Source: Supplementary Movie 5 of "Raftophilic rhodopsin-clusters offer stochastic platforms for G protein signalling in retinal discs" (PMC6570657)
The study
The authors use near-infrared fluorescence imaging to follow rhodopsin, its G protein transducin and other membrane molecules in native disc membranes from bullfrog (Rana catesbeiana) rod photoreceptors, to study how they move and are arranged.

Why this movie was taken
It belongs to the imaging of many transducin molecules at once. One dark-adapted disc, exposed at the bottom of a mechanically fragmented rod outer segment, carries the transducin alpha subunit labelled with HiLyte Fluor 750 (probably about 30 nM, no GTP). Single grey-scale panel; brighter means more labelled protein. Illumination is a highly inclined 750 nm laser on a TIRF microscope. The paper tentatively attributes a bright spot at the upper-left edge to aggregated label at the axoneme. Acquisition was 30 frames per second, so 299 frames would be about 10 s, although the printed clock reads 0 sec at the start and 8 sec in the last frame. The scale bar is probably 2 µm, as in the matching figures.

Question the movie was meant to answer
How is transducin distributed across the disc membrane in darkness, and does its distribution change over time?

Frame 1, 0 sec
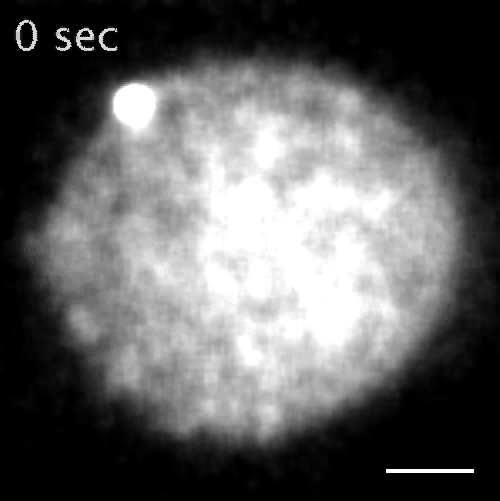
The disc is one of the stacked, flattened membrane sacs that carry a rod's light-sensing machinery. Rhodopsin is densely packed in its membrane, while transducin, a lipid-anchored αβγ heterotrimer, sits on the cytoplasmic face. In a living rod, photoactivated rhodopsin makes transducin swap GDP for GTP, and the released alpha subunit turns on phosphodiesterase, lowering cGMP. How fast this happens depends partly on how often the two proteins meet, so where transducin sits and how it moves matter. Here rhodopsin should be mostly inactive, because near-infrared light barely excites it, and the movie probes transducin's resting arrangement.

At the start, labelled transducin alpha occupies the whole exposed disc, about 9 µm across if the bar is 2 µm, but unevenly. It is most abundant in irregular, partly merging patches over the central region and extending to one side, with sparser gaps between them and a dimmer, still mottled periphery. This suggests local crowding on the membrane, although uneven illumination could contribute to the broad central excess, and saturation hides differences within the brightest patches. The intense spot at the margin is probably aggregated label at the axoneme, rather than ordinary disc transducin. One frame cannot show whether the patches are fixed or constantly exchanging molecules.

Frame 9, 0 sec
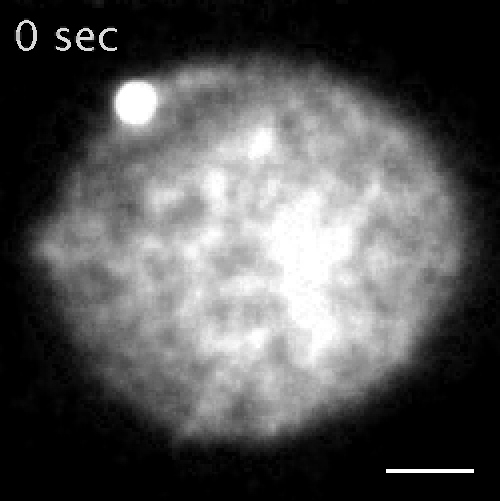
Transducin is redistributing over the dark disc within about a quarter of a second, judging by the clock. The alpha-rich patch just left of centre has broken up into smaller clusters and sparse gaps, while label remains concentrated in an elongated patch right of centre, which kept changing shape and merging with its neighbours. The disc outline and the presumed axonemal aggregate barely moved, so the patches are changing within the membrane rather than being carried by a drifting disc. The whole disc also dimmed by about a tenth, probably through fast bleaching or loss of loosely held label, but a general dimming would not rearrange the patches.

The heterotrimers are probably diffusing laterally. In amphibian discs rhodopsin moves at about 0.4 to 0.5 µm²/s [PMC2736152], and transducin, which is held only by lipids, is commonly modelled as somewhat faster, near 1 to 2 µm²/s. Either range covers roughly 0.7 to 1.5 µm in this time, close to the patch size. Exchange with the solution or random fluctuations in label number could also reshape patches. This argues against rigid clusters, but does not show whether transient crowding exceeds chance. The broad central excess persists, so a longer-lived bias or uneven illumination remains possible.

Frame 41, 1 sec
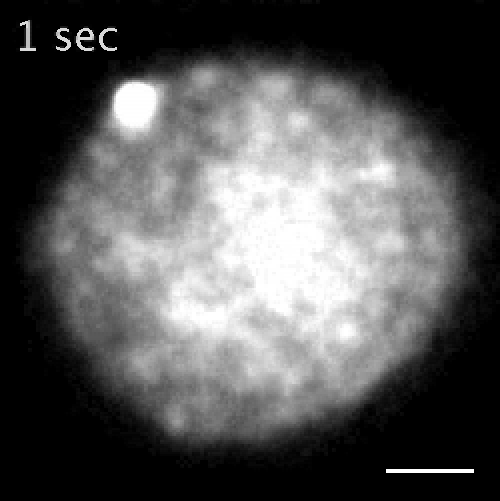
Transducin keeps reshuffling over the dark disc, and its crowded zones look transient. Over roughly a second, the alpha-rich patch right of centre grew compact, then loosened into a fainter mesh, and within about 0.2 s a broad crowded zone formed again nearer the centre. It is now wide and nearly continuous there, with smaller clusters and gaps around it. The disc edge and the presumed axonemal aggregate stayed put, so the disc itself did not move.

This strengthens the case against rigid clusters. At about 1 µm²/s, however, lateral diffusion carries a molecule only about 0.9 µm in 0.2 s, so diffusion alone would struggle to empty and refill a zone 2 to 3 µm wide. Exchange with soluble transducin may contribute, or many small patches may be coinciding; near saturation, modest density changes also look large. Crowding recurs around the centre, which could reflect a real membrane bias or simply stronger illumination there.

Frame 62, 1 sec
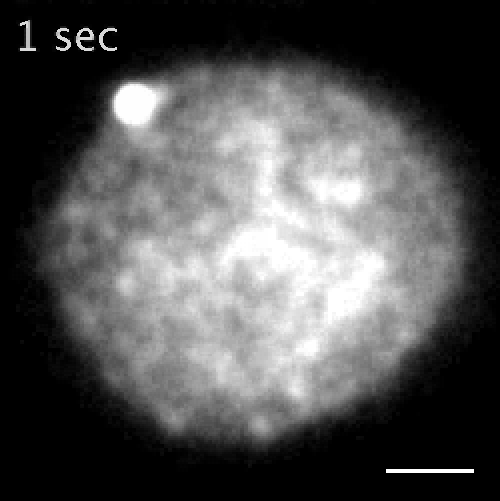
Transducin's crowded zone at the disc centre has come apart, and large and small patches turned over at different rates. Over roughly two-thirds of a second, the broad alpha-rich area kept changing outline but persisted, then within the last 0.1 s or so opened into an arc, an oblique band beside it and a separate patch, with sparser lanes between. Smaller clusters were briefer: a compact one about 1 µm across, on the side nearer the axonemal spot, formed and lost its shape within about 0.2 s.

A dependence on size is what lateral diffusion would predict. Over the movie so far, density variations across the central disc do fade faster the finer they are, at a pace matching roughly 0.6 µm²/s, close to the mobility of rhodopsin itself in amphibian discs (0.4 to 0.5 µm²/s [PMC2736152]). At that rate a patch about 1 µm wide should relax in 0.1 to 0.2 s, whereas a solid zone 2 to 3 µm wide would need the better part of a second. The central zone opened faster than that, so it was probably several smaller excesses merged by near-saturation; exchange with solution remains possible. Label stays richer over the central region, so a membrane bias and stronger illumination there are still unresolved.

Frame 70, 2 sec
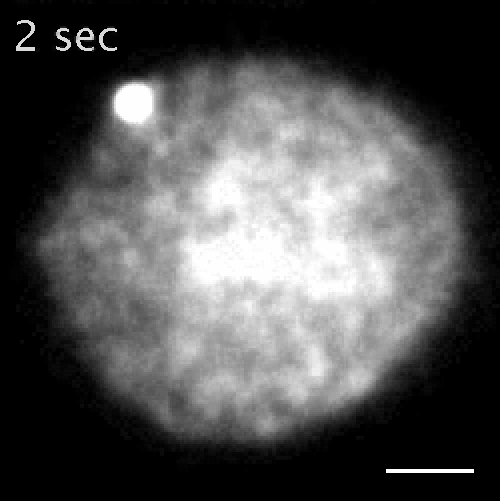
Transducin is gathering again at the disc centre, so crowding there is being rebuilt as well as lost. Over roughly a quarter of a second, the arc and oblique band merged into a broader alpha-rich zone, which thinned and broke up within about 0.1 s. An elongated patch about 1.5 µm long then sharpened toward the axonemal side within one frame or so and soon became rounder. By the end, a nearly continuous band 3 to 4 µm long spans the centre.

A zone this wide changing within one or two frames is too quick for the whole excess to have diffused in or out, so modest density changes near saturation, with smaller patches joining and parting, probably exaggerate it. Random diffusion erases an excess on average, but chance fluctuations can create new ones. Repeated rebuilding could also reflect brief trapping, perhaps by weak contacts with inactive rhodopsin or by lipid domains. The centre's recurring excess, and the persistently sparser region near the axonemal spot, still fit either a membrane bias or uneven illumination.

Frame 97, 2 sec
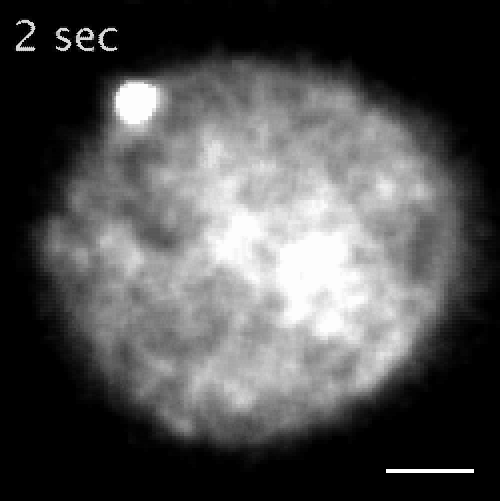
Transducin's crowding dissolves and re-forms in new places, and does not seem to travel as one intact cluster. Over a little under a second, judging by the frame rate, the alpha-rich central band narrowed into a compact zone, while a small separate cluster appeared toward the axonemal side and was soon lost. The label then loosened into a broad mottled mesh, densest just right of centre. Over the next third of a second it gathered into an oblique band, which within about 0.1 s split into a patch roughly 1 µm wide near the centre and a larger one, about 2 µm, beside it.

Where the old band's axonemal-side end lay, transducin is now only moderately abundant, although the disc stayed put. A fixed illumination pattern therefore cannot explain individual patches, though it could still explain the broad central excess. The sparse gaps also change position, which argues against permanent barriers or fixed binding sites. Diffusion with brief trapping fits, but so does chance crowding.

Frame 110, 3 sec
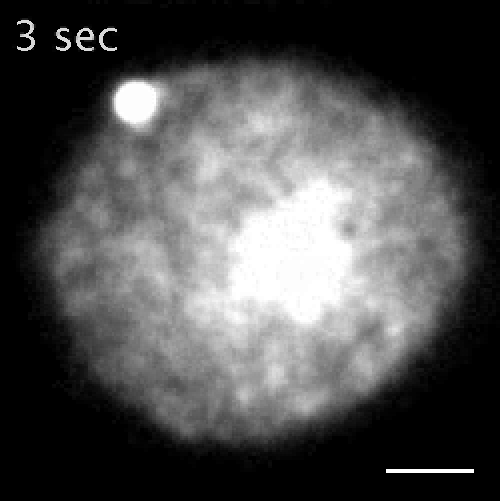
Transducin has consolidated at the disc centre. Over about 0.4 s, the two crowded patches joined into a ragged zone, briefly enclosing a sparse gap that filled within a few frames. The zone then became compact and is now a nearly continuous alpha-rich area about 3 µm across, with a small sparse notch at its edge. Its core has lasted for the whole interval while its borders kept shifting, whereas a cluster under 1 µm wide near the disc margin was much briefer.

Slow loss of such a wide zone fits diffusion, but its build-up needs a chance excess, brief retention by membrane partners or lipids, or arrival from solution. Saturation hides how much transducin was gained. The sparsest pocket near the axonemal side partly filled as the centre became denser, so the centre did not simply draw label from there. Repeated recovery at nearly the same place favours a lasting central bias, real or from illumination, with fluctuations on top.

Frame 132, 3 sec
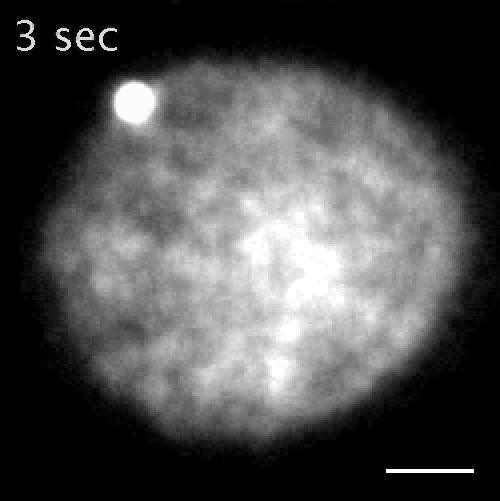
Transducin's dense central zone is dispersing, and the label is now spread more evenly over the disc. The compact 3 µm area held together for about 0.1 s, then opened into branches with sparse gaps. By about 0.4 s it had shrunk to an oblique band; it briefly broadened again, and now leaves a ragged arc around a sparser lane. Meanwhile, small alpha-rich patches became more prominent between the centre and the margin farther from the axonemal spot, and in the region just inside the margin on one flank.

Lateral diffusion would need roughly a second or more to halve an excess 3 µm wide, so the zone did not drain as a whole in 0.4 s. It more likely stood only a little above the saturation level and broke up along internal gaps, through submicrometre fluctuations that diffusion can make this fast; nothing here calls for active transport. Whether the same molecules reached the outer patches cannot be told without single-molecule tracks, and some may have left the membrane. Bleaching alone would not explain the brief partial recovery. A central excess is still present, so a lasting bias, real or optical, accounts for part of the crowding.

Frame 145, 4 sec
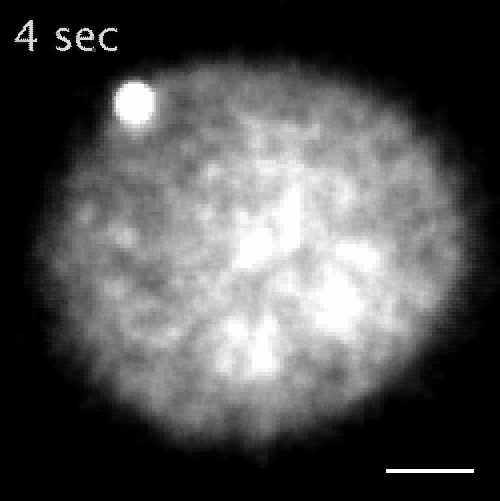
Transducin's crowding has split into separate patches. Over the first 0.1 s or so, the ragged arc broadened and closed around a sparse gap just under 1 µm wide. It then broke quickly into a loose mesh, and over the next 0.2 s label gathered into a patch near the centre, another on the flank farther from the axonemal spot, and a third partway to the margin. The disc stayed put.

The central patch, about 1 µm wide, stayed in nearly the same place for roughly 0.2 s, about as long as a patch of that size should last at the 0.4 to 0.5 µm²/s suggested by the average turnover so far, so it needs no special retention. The third patch is different: its shape and links to neighbours changed, but label at one site in it stayed about 30% richer than its surroundings throughout. Free diffusion can rebuild a patch by chance, but this persistence slightly favours retention, probably by rhodopsin or lipid partners, or hindered movement around incisures, the clefts that divide frog discs into lobes. Uneven illumination could still favour these sites, but cannot explain their changing shapes.

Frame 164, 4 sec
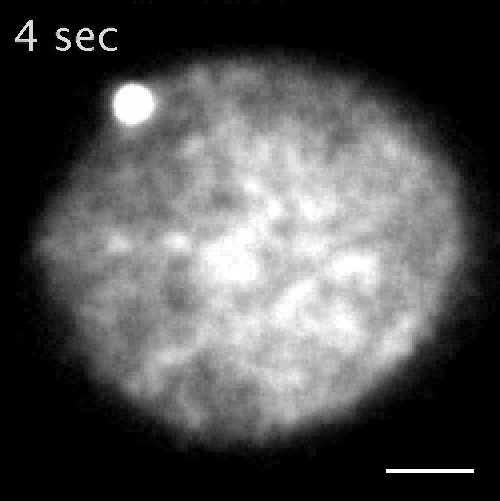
Transducin's separate patches have dissolved, and a different set has formed. Over about 0.6 s, judging by the frame rate, the label first loosened into small clusters, then was densest in an arc on the flank farther from the axonemal spot. It next gathered into an oblique band and spread into a fine, nearly even mesh. Within the last 0.1 s, a patch just over 1 µm wide condensed on the axonemal side of the centre, with an oblique streak beyond it.

The third patch refilled in a new shape and then faded at its brightest point over the last 0.2 s or so. About half a micrometre nearer the margin, however, label stayed 10 to 30% richer than its surroundings to the end, so a weak local excess outlived the visible patch and some slow retention there is not excluded. The flank site changed shape throughout and ended no richer than its surroundings. Sparse sectors seen in the mesh partly filled within 0.1 s, so fixed barriers such as incisures probably do not define them. Lateral diffusion with chance crowding explains most of the visible change; partial trapping remains possible.

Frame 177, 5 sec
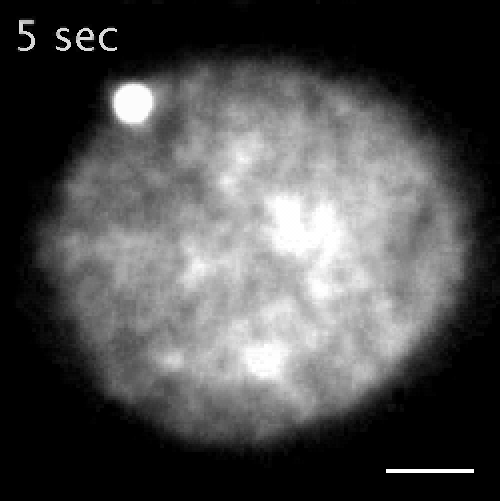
Transducin's dense patch on the axonemal side of the centre has dispersed, and new crowded zones have formed elsewhere. The old patch held together for a little over 0.1 s, then within about 0.1 s the label lay in an oblique band 3 to 4 µm long, which soon broke up. A crescent about 2 µm wide then appeared partway to the margin and condensed into a compact patch about 1 µm across. Over the last 0.1 s or so, a band on the far side of the centre gathered into a wider patch.

Because label was spread fairly evenly between these stages, the old patch did not simply migrate as a unit. Its dispersal fits lateral diffusion. Condensation of the crescent runs against average diffusive spreading, so it needs a chance gathering, brief retention or arrivals from solution. The compact patch has lasted under 0.2 s, but a looser one lay near the same site earlier and faded, which keeps short-lived trapping plausible without showing it.

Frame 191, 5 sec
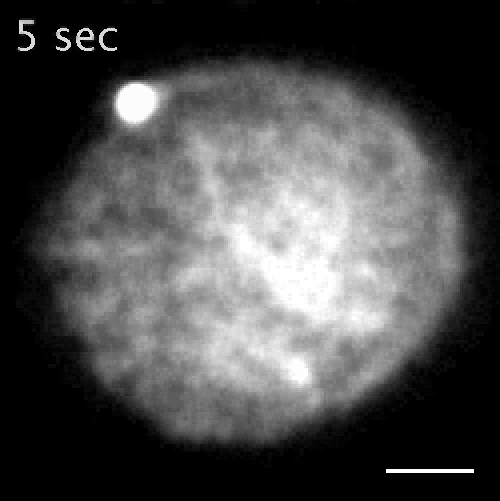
Transducin's two dense patches have dispersed, and crowding has re-formed in shifted positions over roughly half a second. The compact patch partway to the margin outlived the looser start of the neighbouring central one by about 0.1 s, then vanished within the next 0.1 s, so it lasted perhaps 0.3 s at most. Label passed through an arc and a fairly even mesh, gathered quickly into a broad central zone, loosened again, and now forms an oblique zone with a tail toward the axonemal side. Its core lies over 1 µm from the old central patch.

A smaller patch has returned near the compact patch's former site, but about 0.7 µm away and after a gap, which weakens the case for a fixed trap there. A sparse pocket beside it has lasted about 0.2 s, so depletion also outlives single frames. Labelled molecules are probably only a subset of disc transducin, so chance fluctuations in label could exaggerate crowding of the whole pool.

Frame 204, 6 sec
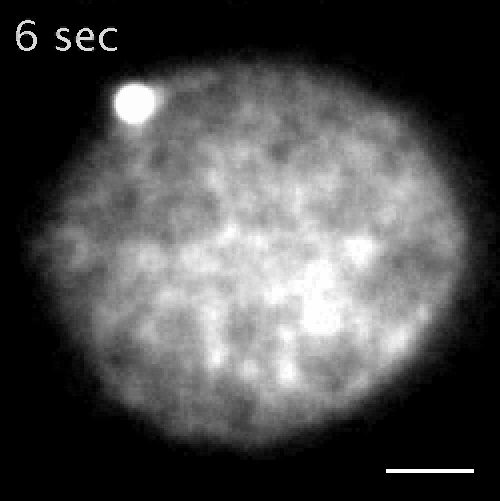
Transducin's oblique dense zone has broken up and partly re-formed, while a small patch nearer the margin has outlasted everything around it. Over roughly half a second, the zone fragmented within about 0.1 s, gathered into an elongated core about 2 µm long, then split in two. It is now a core just over 1 µm wide, joined to a ragged mesh reaching toward the opposite flank. Such reshaping still fits lateral diffusion with chance crowding.

The small patch, roughly 0.6 µm wide, is harder to explain that way. It dimmed twice and brightened between, but never disappeared: it remained the sharpest or second sharpest cluster on the disc in every frame, within about 0.3 µm, and has now lasted about half a second. At the 0.4 to 0.5 µm²/s suggested by the disc's average turnover, an excess this small should disperse within about 0.1 s, and chance clusters in simulated free diffusion at that rate stay this prominent for only about 0.3 s at most. Retention by rhodopsin or lipid partners, with molecules exchanging, would fit the changing brightness. A small, slow aggregate of label, or label trapped just beneath the disc, is possible too.

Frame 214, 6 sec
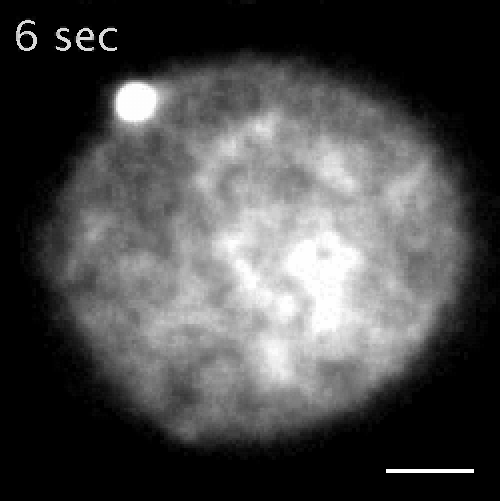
Transducin's dense core right of centre has persisted and lengthened instead of dispersing. Over about 0.3 s, judging by the frame rate, it first rounded up and widened, then branched and re-formed as two touching lobes. It is now a zone about 2 µm long with a small sparse notch. Free diffusion could preserve an excess this wide for a few tenths of a second, but its growth needs a chance gathering, retention or new arrivals.

The small patch nearer the margin remained the sharpest cluster on the disc for most of this interval, creeping about 0.5 µm, and in the last two or three frames it broadened and lost that prominence. It had then lasted about 0.8 s, moving as if at only about 0.1 µm²/s, several times slower than the label around it. A compact cluster on the core's axonemal side, by contrast, was prominent for about a frame and gone within 0.1 s, as free diffusion predicts. This contrast supports local retention or a slow assembly, probably on rhodopsin or lipid partners with transducin exchanging through it. Its broadening fits a single rigid aggregate poorly, although overlap with neighbouring label could mimic that.

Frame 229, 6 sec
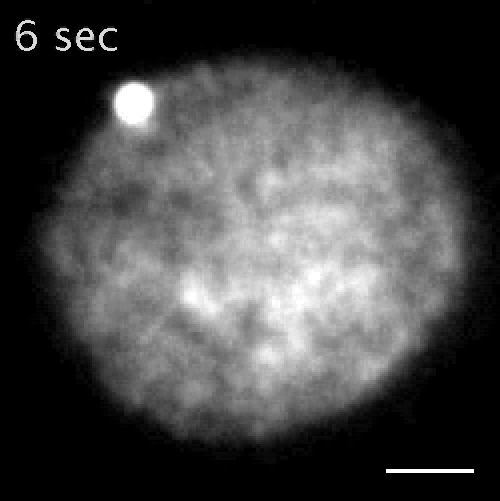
Transducin's dense core right of centre has dispersed, leaving the label more evenly spread. Over roughly half a second, the core briefly held its elongated form, then became a crescent nearly 3 µm across around a sparser pocket. The crescent's base condensed into a patch about 1 µm wide, which lasted about 0.2 s before fading into a ragged mesh. A new oblique patch formed on the axonemal side within the last 0.1 s or so. Lateral diffusion explains the dispersal, while chance gathering or arrivals from solution could supply the new patch.

The small patch between the centre and margin has lost its identity. Its compact form broke into fainter, wider spots whose brightest point shifted over about 1 µm, with only momentary sharp clusters near the old site. The surrounding area nevertheless stayed roughly 15 to 45% richer than its neighbourhood. Whatever held the compact cluster for most of a second has therefore let go or spread out, which fits molecules released from a temporary membrane partner better than a permanent binding site; a slow aggregate leaving focus or bleaching is also possible.

A central excess remains even with the label spread more evenly, so a lasting bias, real or from illumination, still fits.

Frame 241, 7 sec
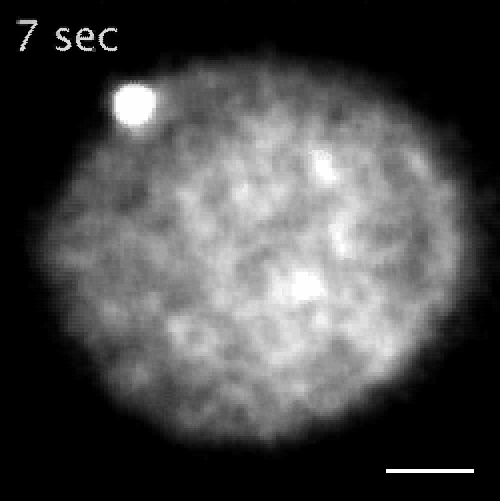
Transducin has passed from a broad crowded band to several smaller concentrations in about 0.4 s. The oblique patch on the axonemal side lost its shape within the first 0.1 s. Label then lay in a band about 4 µm long across the half away from the axonemal spot, broke into patches, and became more even before three compact patches emerged, the largest about 1 µm wide. Lateral diffusion accounts for the losses; chance encounters, brief retention or arrivals from solution could supply the new patches. This last sharpening looks abrupt partly because the current image is encoded more crisply.

One of these patches, midway between centre and margin, appeared early, faded and returned within about 0.5 µm. With so many fluctuating patches, some should recur by chance, so recurrence alone is weak evidence for retention; the unbroken persistence of the earlier marginal cluster is stronger. A thin label-rich strip along the far flank's margin outlasted many interior patches, and the membrane there has kept its brightness while the disc as a whole lost about a fifth. Rim geometry or edge-on membrane could make such a strip, but would not by itself spare it from dimming; a slow shift of label or of illumination toward that flank could.

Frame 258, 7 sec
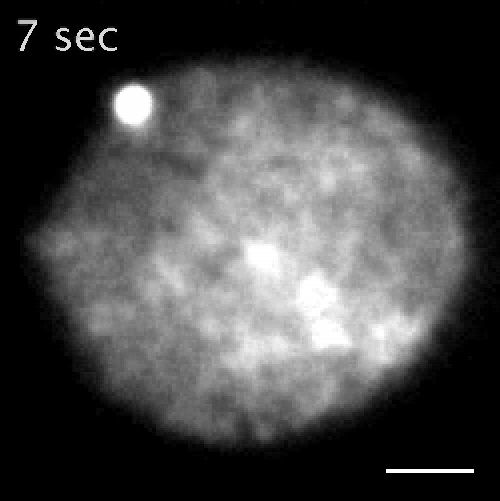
Transducin's three separate patches have dispersed and a new chain of crowding has formed, running from the disc centre toward the flank farther from the axonemal spot. Over roughly half a second, two patches faded within the first 0.2 s and the label spread into a broad, fairly even zone. Small clusters then appeared near the centre, and in the last 0.1 s or so they strengthened into saturated patches about 0.7 to 1 µm wide. The dispersal fits lateral diffusion, while the sharpening needs chance gathering, brief retention or arrivals from solution.

The largest earlier patch behaved differently: it dimmed midway, but its site stayed comparatively rich and refilled within about 0.4 µm. Weak trapping by rhodopsin or lipids could do this, but so could stronger illumination making chance excesses there look larger. Label along the far flank's margin also persisted and has broadened inward, which a purely edge-on view of the rim would not explain. The sector near the axonemal spot remains sparse.

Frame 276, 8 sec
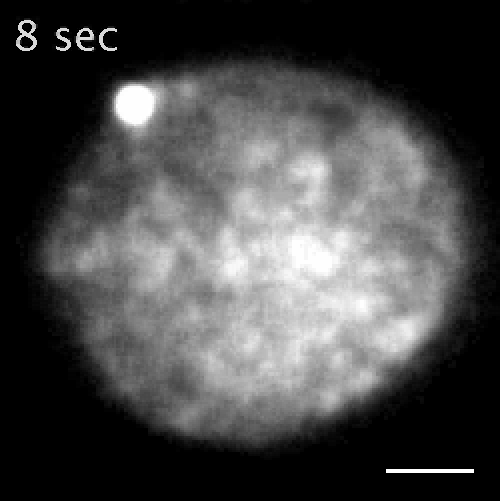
Transducin's chain of crowded patches has dissolved, but not all at once. Within about 0.1 s, the patch at the disc centre had largely faded and the others lay in an arc. One patch at the chain's flank end, roughly 0.7 µm wide, stayed within about 0.3 µm for some 0.3 s while its shape changed, then vanished within 0.1 s. As it went, label gathered into a central zone about 2 µm wide, which loosened into small clusters and is now densest in a core of about 1 µm right of centre.

The central turnover fits lateral diffusion with chance crowding. The flank-end patch lasted longer than free diffusion at about 1 µm²/s predicts for its size, which fits brief retention, probably by rhodopsin or lipid partners; but one slow patch among many could also arise from successive chance excesses. Label near the flank margin stayed rich throughout, while the sector beside the axonemal spot remained sparse, so a steadier bias, membrane-based or from illumination, underlies the rapid reshuffling.

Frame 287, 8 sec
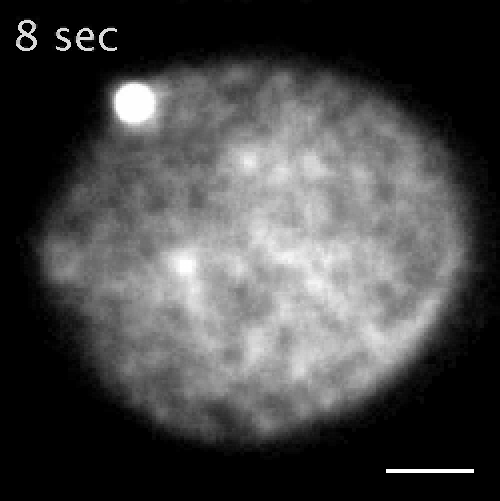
Transducin's crowding at the disc centre has peaked and dispersed in roughly a third of a second, leaving a fine, nearly even mesh. The core first merged into a band about 2.5 µm long, then within about 0.1 s gathered into a dense wedge right of centre. The wedge kept changing outline for another 0.1 s or so and was gone soon after. Three small clusters, each about 0.5 µm, sharpened alongside it and loosened within a frame or two, as free lateral diffusion predicts.

A cluster of similar size just on the axonemal side of the centre lasted longer, staying within about 0.4 µm for some 0.25 s before fading. Brief retention with molecules exchanging could explain this, but successive chance excesses remain possible. A new compact cluster about 1 µm beyond it stands out now.

Label near the flank margin has narrowed again to a thin strip following the edge, so rim geometry may contribute more than I allowed when it had broadened inward.

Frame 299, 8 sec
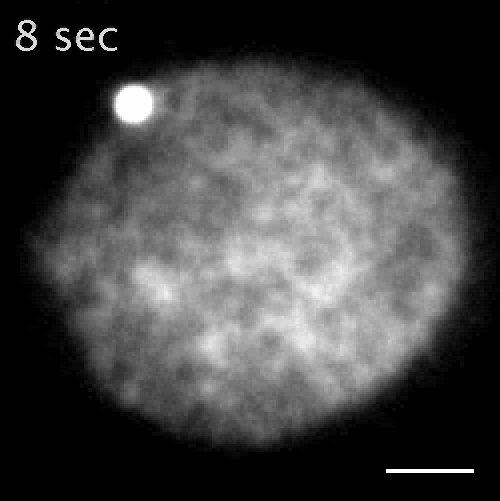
Transducin keeps turning over to the end of the movie: one set of dense clusters is replaced by another within about 0.4 s. The compact cluster on the axonemal side lasted for about 0.1 s, then spread out. An elongated patch about 1 µm long then condensed at the disc centre, stayed within about 0.3 µm for some 0.15 s, and dissolved into a ragged mesh. A new patch, about 0.7 µm from the lost cluster, now stands out on the axonemal side, although fairly even label in between argues against simple migration.

The dissolution fits lateral diffusion, while the condensation and short persistence fit brief retention by rhodopsin or lipid partners, or chance crowding. The strip along the flank margin is less sharply outlined, but label there is still nearly as rich as in the membrane inside it and slightly richer than at the start, although the disc as a whole has dimmed.

In the dark, then, transducin is unevenly distributed and reshuffles within tenths of a second. Beneath that, the balance shifted slowly: the sector beside the axonemal spot became sparser, from about 0.9 to under 0.75 of the disc average, while the opposite flank's margin gained. Slow movement of label, or a change in illumination or disc tilt, could do this.

